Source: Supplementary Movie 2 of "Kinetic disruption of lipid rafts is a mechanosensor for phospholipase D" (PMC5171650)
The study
The authors use super-resolution imaging and enzyme assays in mouse C2C12 myoblasts to ask how cholesterol-rich membrane domains (lipid rafts) are organised, and whether disturbing them affects the membrane-associated enzyme phospholipase D2.

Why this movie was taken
It is the treated counterpart of a movie of untreated cells. Live C2C12 cells were imaged by dSTORM after treatment with 100 µM methyl-beta-cyclodextrin (mβCD), a compound that extracts cholesterol from membranes. The label is fluorescent cholera toxin B (Alexa 647 is named for the fixed cells), which binds the raft lipid GM1. Green dots are taken to be single-molecule localizations of this label; the display colour is not explained. Single panel, no printed clock. Raw data were recorded at 200 frames per second and condensed as for the untreated movie: each movie frame overlaps three 0.25 s windows (0.75 s in total). Live recordings are described as 2.5 min long, but the span of this file is not stated. Scale bar 2 µm.

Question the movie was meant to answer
How are GM1-labelled signals distributed in the membrane of mβCD-treated live cells, and how does their arrangement behave over time?

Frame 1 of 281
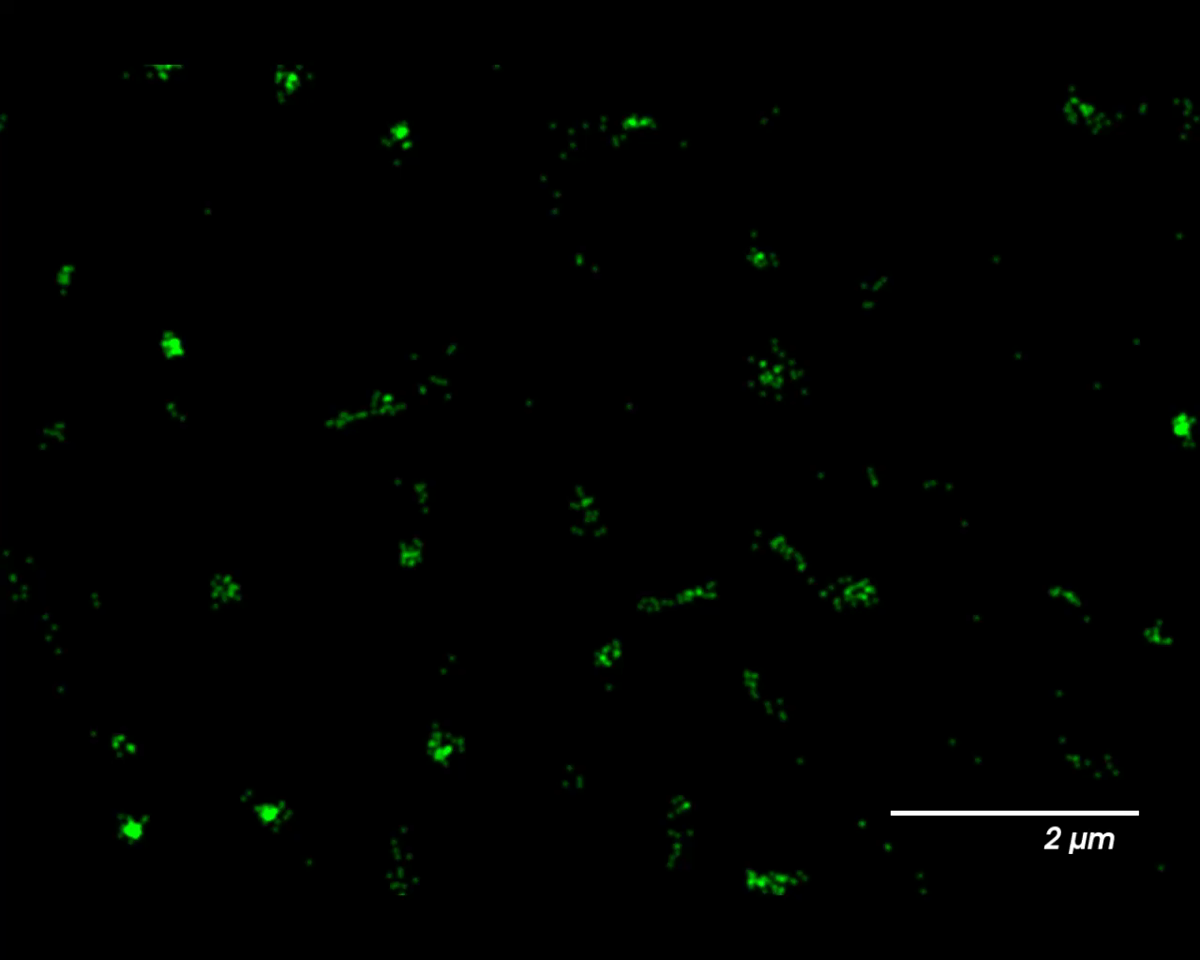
The system is the plasma membrane of a living mouse myoblast, where the ganglioside GM1 sits in the outer leaflet and tends to pack with sphingolipids and cholesterol into nanoscale rafts. Cholera toxin B, with up to five GM1-binding sites, reports where that lipid is. In other work, palmitoylated phospholipase D2 binds these cholesterol-dependent GM1 domains, which hold the enzyme away from its substrate [PMC10942622]. Here the cell was given mβCD to extract cholesterol, so the movie probes whether GM1 assemblies persist and how long they stay in place. At 100 µM the loss is probably partial: elsewhere 5 mM for 30 minutes is expected to remove 30–40% [PMC9463655].

At the start, GM1 is still unevenly distributed: compact clusters about 150–300 nm across are separated by micrometres of nearly unlabelled membrane, alongside looser patches and isolated localizations. The treatment has therefore not dispersed the label evenly; an untreated cell starts with clusters of similar size, though more of them. Several groups form strings some 0.6–0.7 µm long. Because this image pools 0.75 s, these are probably GM1–toxin complexes caught diffusing, while the dense spots would be confined ones; elongated domains are the alternative. Repeated blinking of one toxin can also mimic a cluster, and the pentavalent toxin may itself gather GM1, so brightness does not count lipids.

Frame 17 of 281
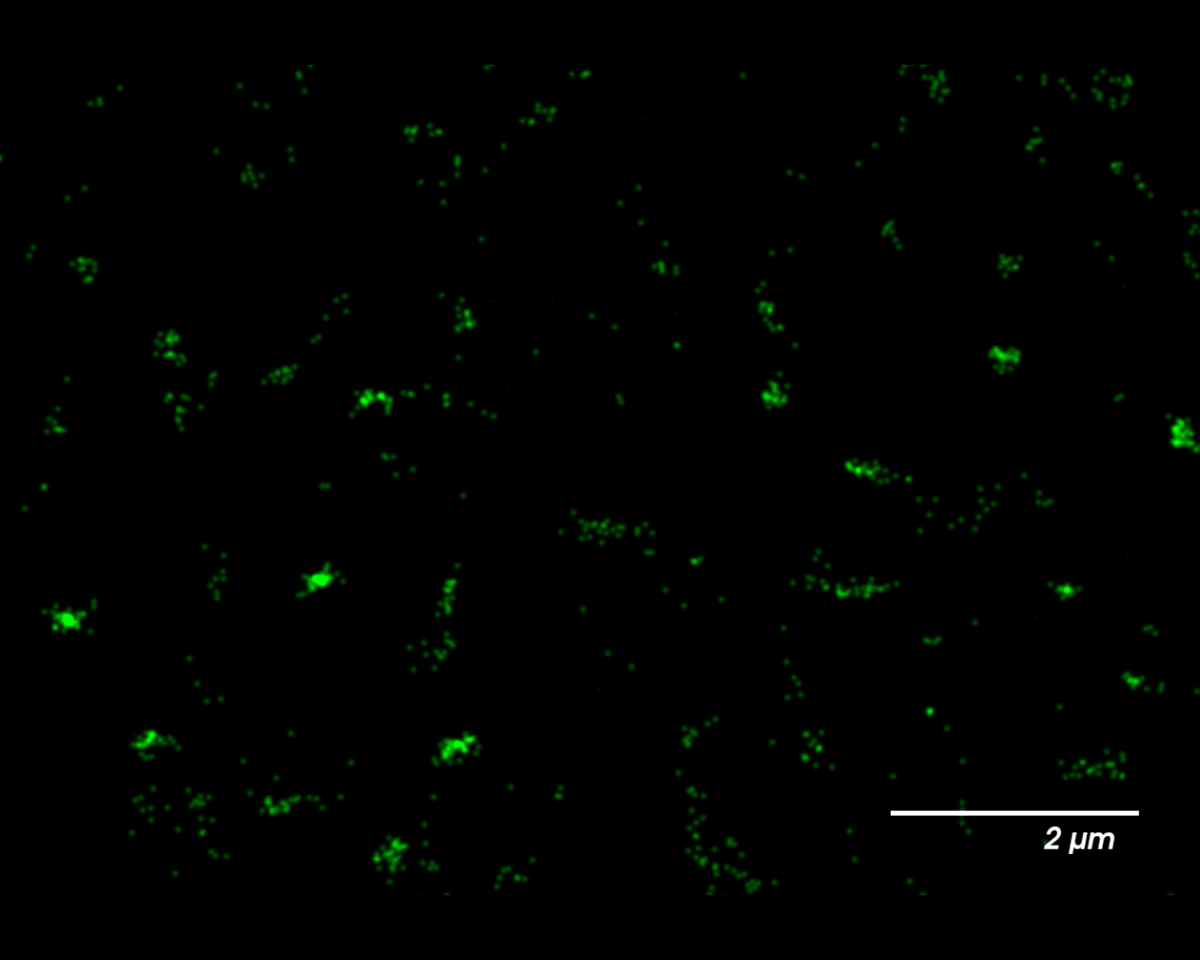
GM1–toxin complexes are switching between confined and mobile states over a few successive images. Each 0.75 s image is held for two or three movie frames, so this interval contains only seven. Some sites hold their label throughout: the cluster at the right margin, one in the lower left and one left of centre stay within a few hundred nanometres while their outlines keep changing. Others let go. The compact cluster nearest the lower-left corner stretches into a faint string within two images. Its neighbour stays tight much longer, then is replaced by a loose trail. The reverse also occurs, as two loose or elongated groups on the left condense into dense spots by the end.

This strengthens the earlier reading that strings are moving complexes rather than fixed elongated domains. The traps are probably transient, perhaps cortical actin corrals, membrane pits or residual cholesterol-containing domains; the label cannot distinguish them. In the last image the number of localizations jumps by about 40% and the field looks less tightly clustered. The untreated cell shows a similar early step, so more fluorophores switching on is likelier than rafts dispersing under mβCD.

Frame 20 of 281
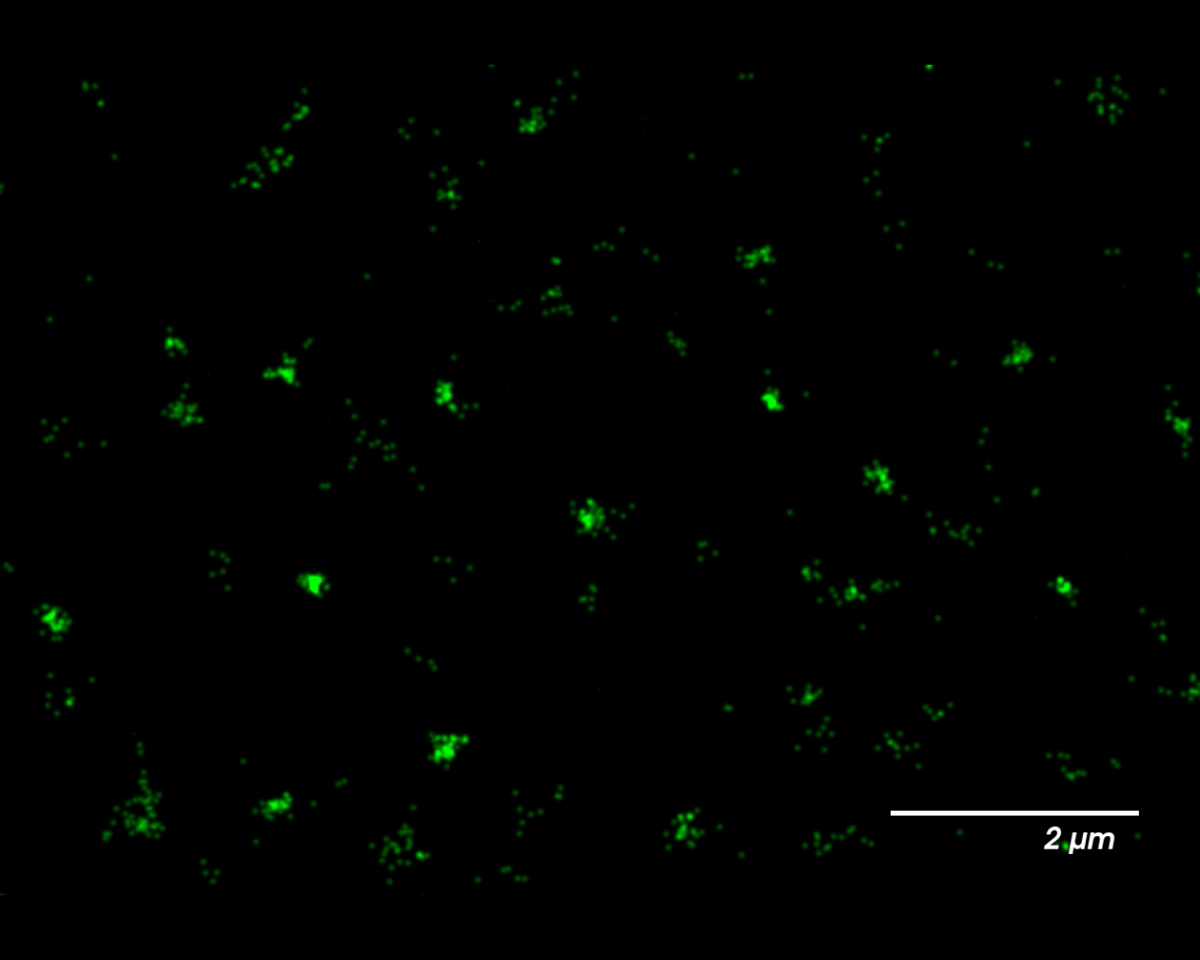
GM1–toxin complexes keep passing between trapped and mobile states. These two frames show successive images that share only about a tenth of their isolated localizations, so label that stays put mostly reflects real persistence or repeated blinking in place. Several dense sites on the left, at lower centre and on the right hold their places to within about 0.1–0.2 µm, as expected for confined complexes.

Elsewhere, mobile label settles: the elongated patch near the centre, the string to its right and one at lower left each contract into a compact spot within or beside their former tracks, and the long hooked trail at the bottom gives way to one cluster. This further favours paths over fixed elongated domains. In the lower left, a tight cluster disappears and a trail now leads from near its site into a patch about 0.6 µm away, probably one complex escaping, though a different blinking toxin could be responsible. GM1 trapping thus still forms and breaks after mβCD, with no net dispersal yet.

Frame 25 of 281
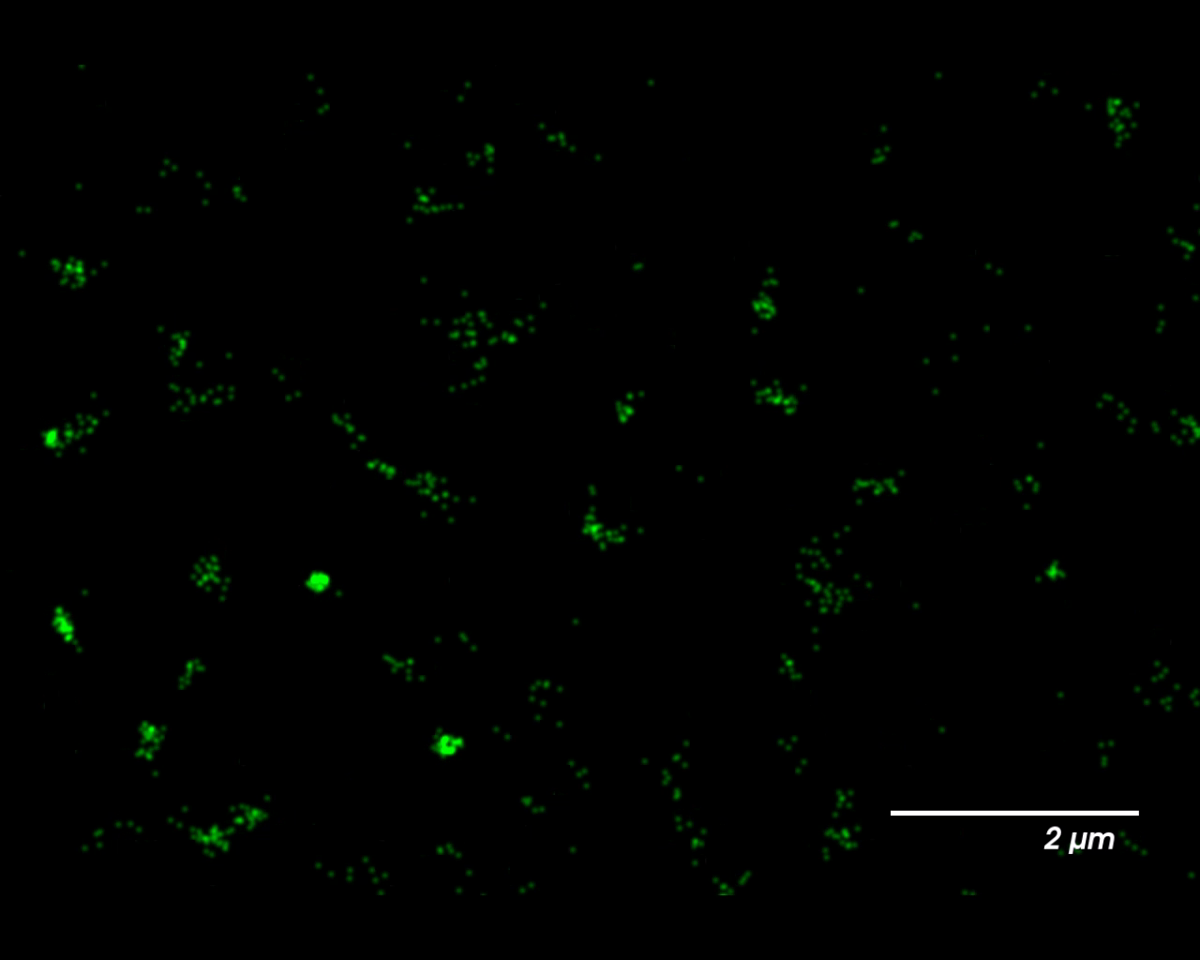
Several confined GM1–toxin complexes let go over these three successive images, while clustering across the whole field hardly changes. Two dense groups, one left of the centre and one to its upper left, loosen and then vanish, and one in the right half fades away. The central cluster and the one to its right also spread. Blinking or bleaching could account for the fading, but the spreading fits weaker confinement. The share of label lying in dense spots slips only from about 67% to 62%, within its usual variation, so this is not progressive dispersal.

Trapping remains possible: near the left edge, scattered label gathers into a dense spot that still has a short tail, probably a complex arriving and stopping. Two sites left of centre stay dense within about 0.1 µm, one tightening into a round spot. The neighbouring loose patch has become a broken chain about 1.1 µm long. If one complex made it within 0.75 s, diffusion would be roughly tenths of a µm²/s, close to the 0.17–0.21 µm²/s measured for this toxin in other cells [PMC3325267], though several complexes could line up. Long-lived and leaky confinement therefore coexist in this mβCD-treated membrane.

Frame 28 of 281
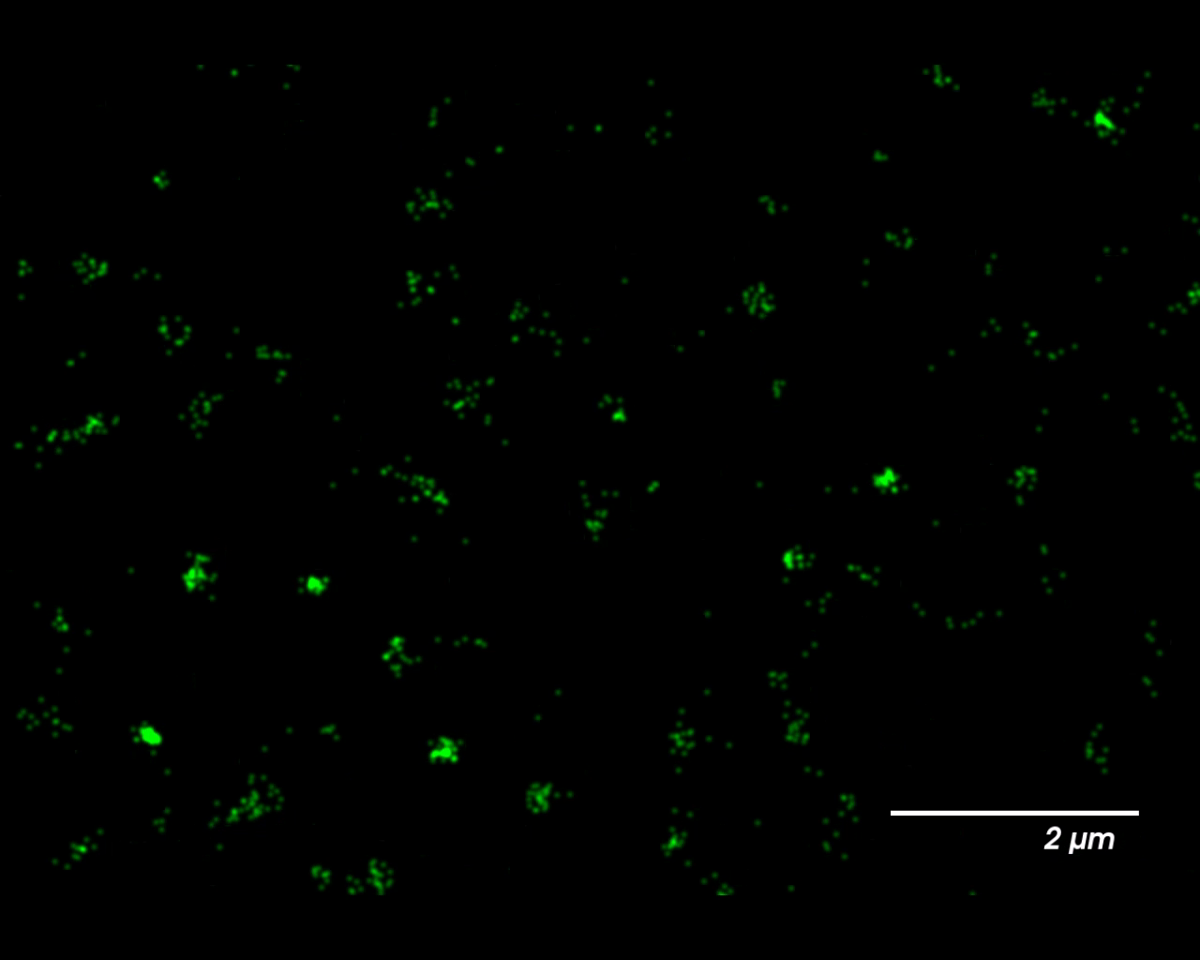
GM1–toxin complexes change state between one image and the next, with capture at some sites matched by release at others. These frames show two successive 0.75 s images, and the share of label in dense spots stays near 62–63%, so the losses in the previous interval have not grown into dispersal. In the lower left, an elongated group tightens into a dense spot at the same site, and a loose patch above it gains a dense core. Right of centre, a short string contracts in place, while a broad patch gives way to a compact spot at its edge.

The complex that seemed to stop near the left edge did not stay: its dense spot has opened into a string about 0.8 µm long. A tight group below it thins to a few localizations, through escape or blinking. Two sites left of centre persist within about 0.1 µm. Differences in trap lifetime probably reflect several kinds of confinement surviving the mβCD treatment, though the label cannot identify them.

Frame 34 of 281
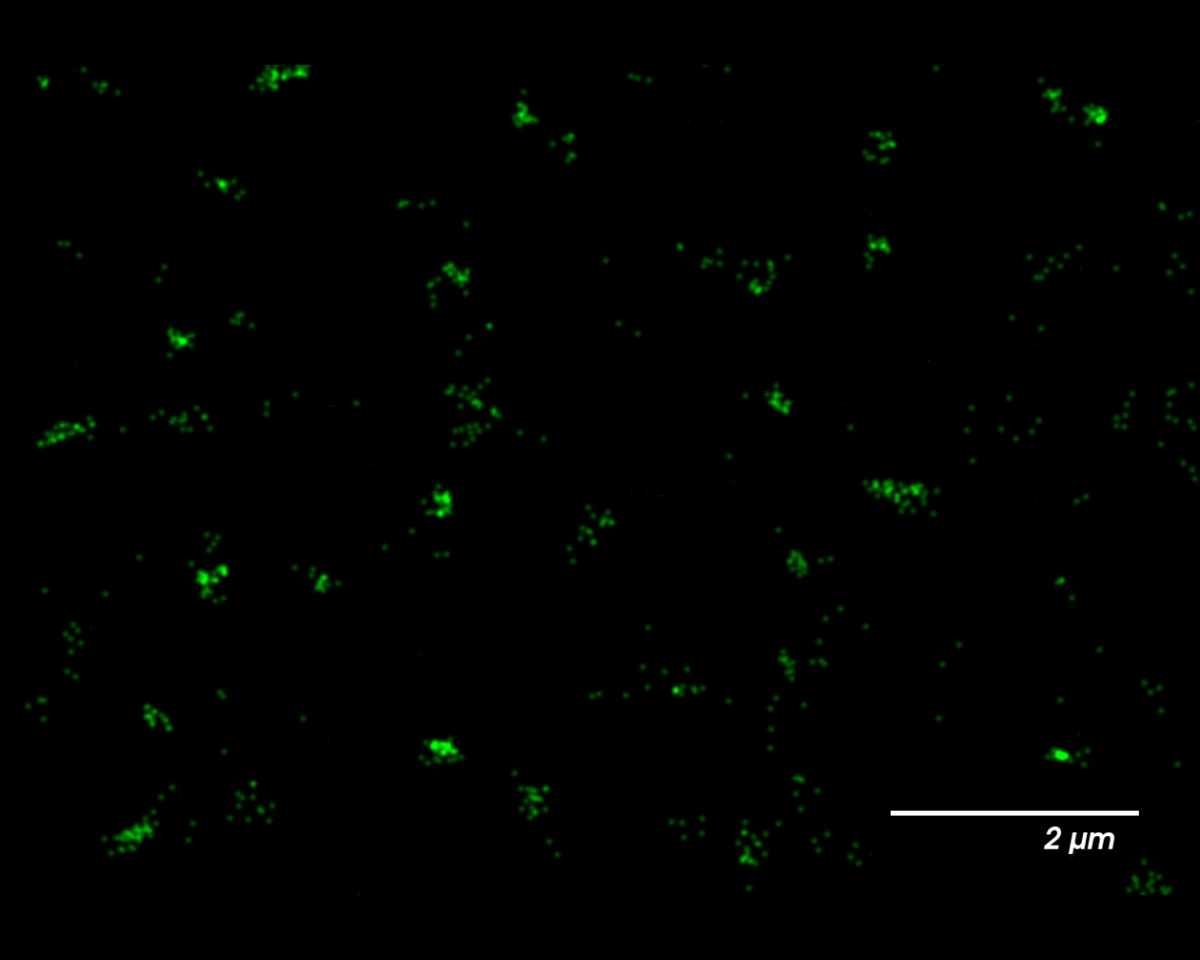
GM1–toxin complexes escape some traps here while others hold, again with no net dispersal after mβCD. The dense spot newly formed in the lower left lasted about one 0.75 s sample before dissolving into scattered localizations and then a thin arc. The one right of centre held for another sample, then spread into a patch about 0.6 µm long. The elongated group left of centre did the reverse, contracting stepwise into a compact spot at one end of its track.

Two neighbouring sites at upper right, about 0.4 µm apart, swap which is denser and then swap back. A complex hopping between adjacent confinement zones would do this, as would two toxins blinking in turn. The string near the left edge condensed and reopened, suggesting repeated slowing within one small region.

Two sites on the left stay dense within about 0.1 µm. A third thins in place, better explained by blinking or bleaching than by escape.

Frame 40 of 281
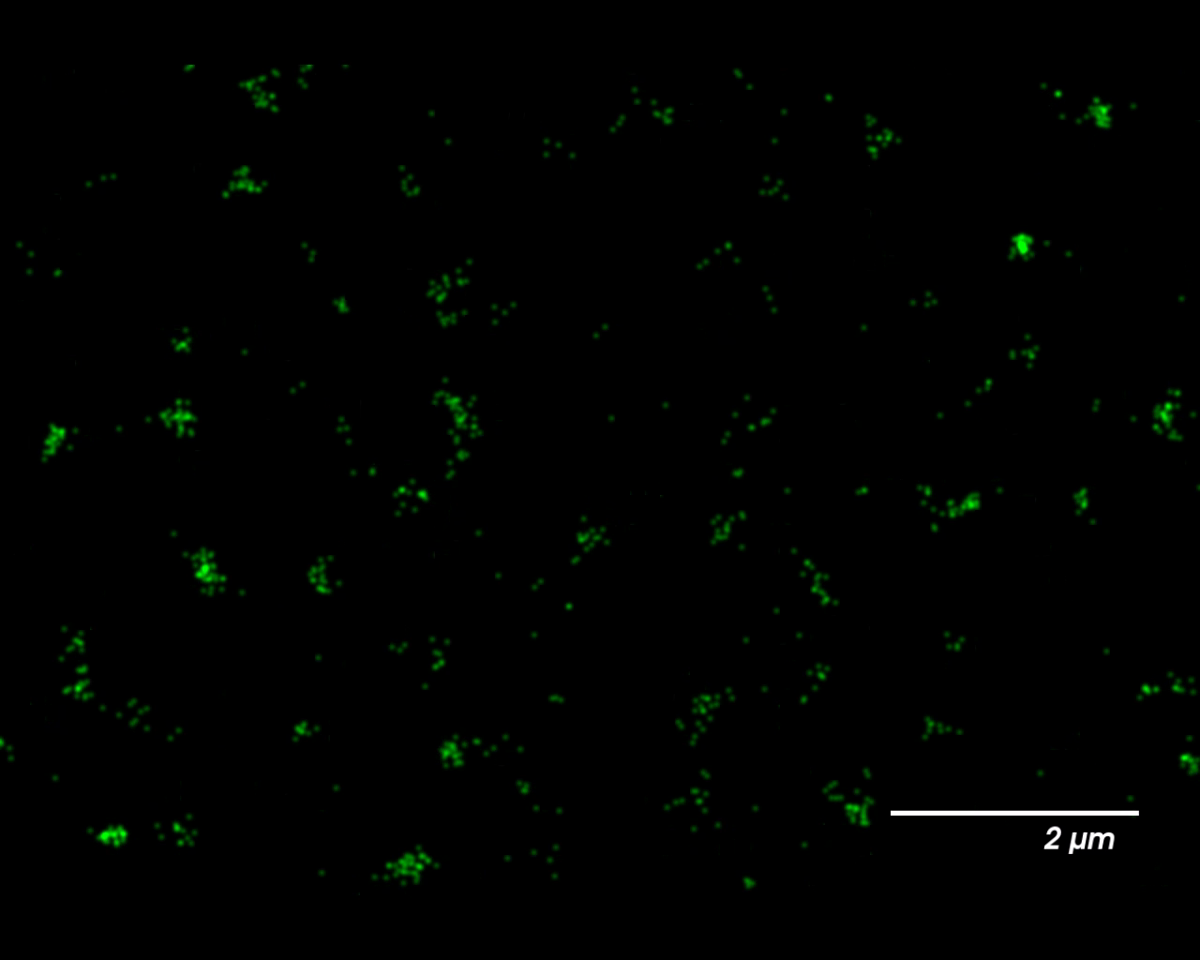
GM1–toxin complexes now return to places they had just left, suggesting that some traps outlast any single visit. The dense cluster at lower left-centre opens into a loose trail for one 0.75 s sample, then recondenses within about 0.1 µm of its old position. The paired sites at upper right repeat their exchange, the neighbour becoming denser and then giving way again. This fits hopping between two confinement zones better than before, though alternating blinking remains possible.

Capture continues too. Near the right edge, loose label gathers over successive samples, and to its upper left a sparse trail about 0.8 µm long is replaced by a tight spot. In the lower left, an elongated group contracts, while a nearby cluster broadens and then gives way to scattered localizations leading toward a group about 0.6 µm away, probably by escape. One left-hand site stays dense throughout, while another thins in place, perhaps through blinking. Trapping and release remain roughly balanced after mβCD.

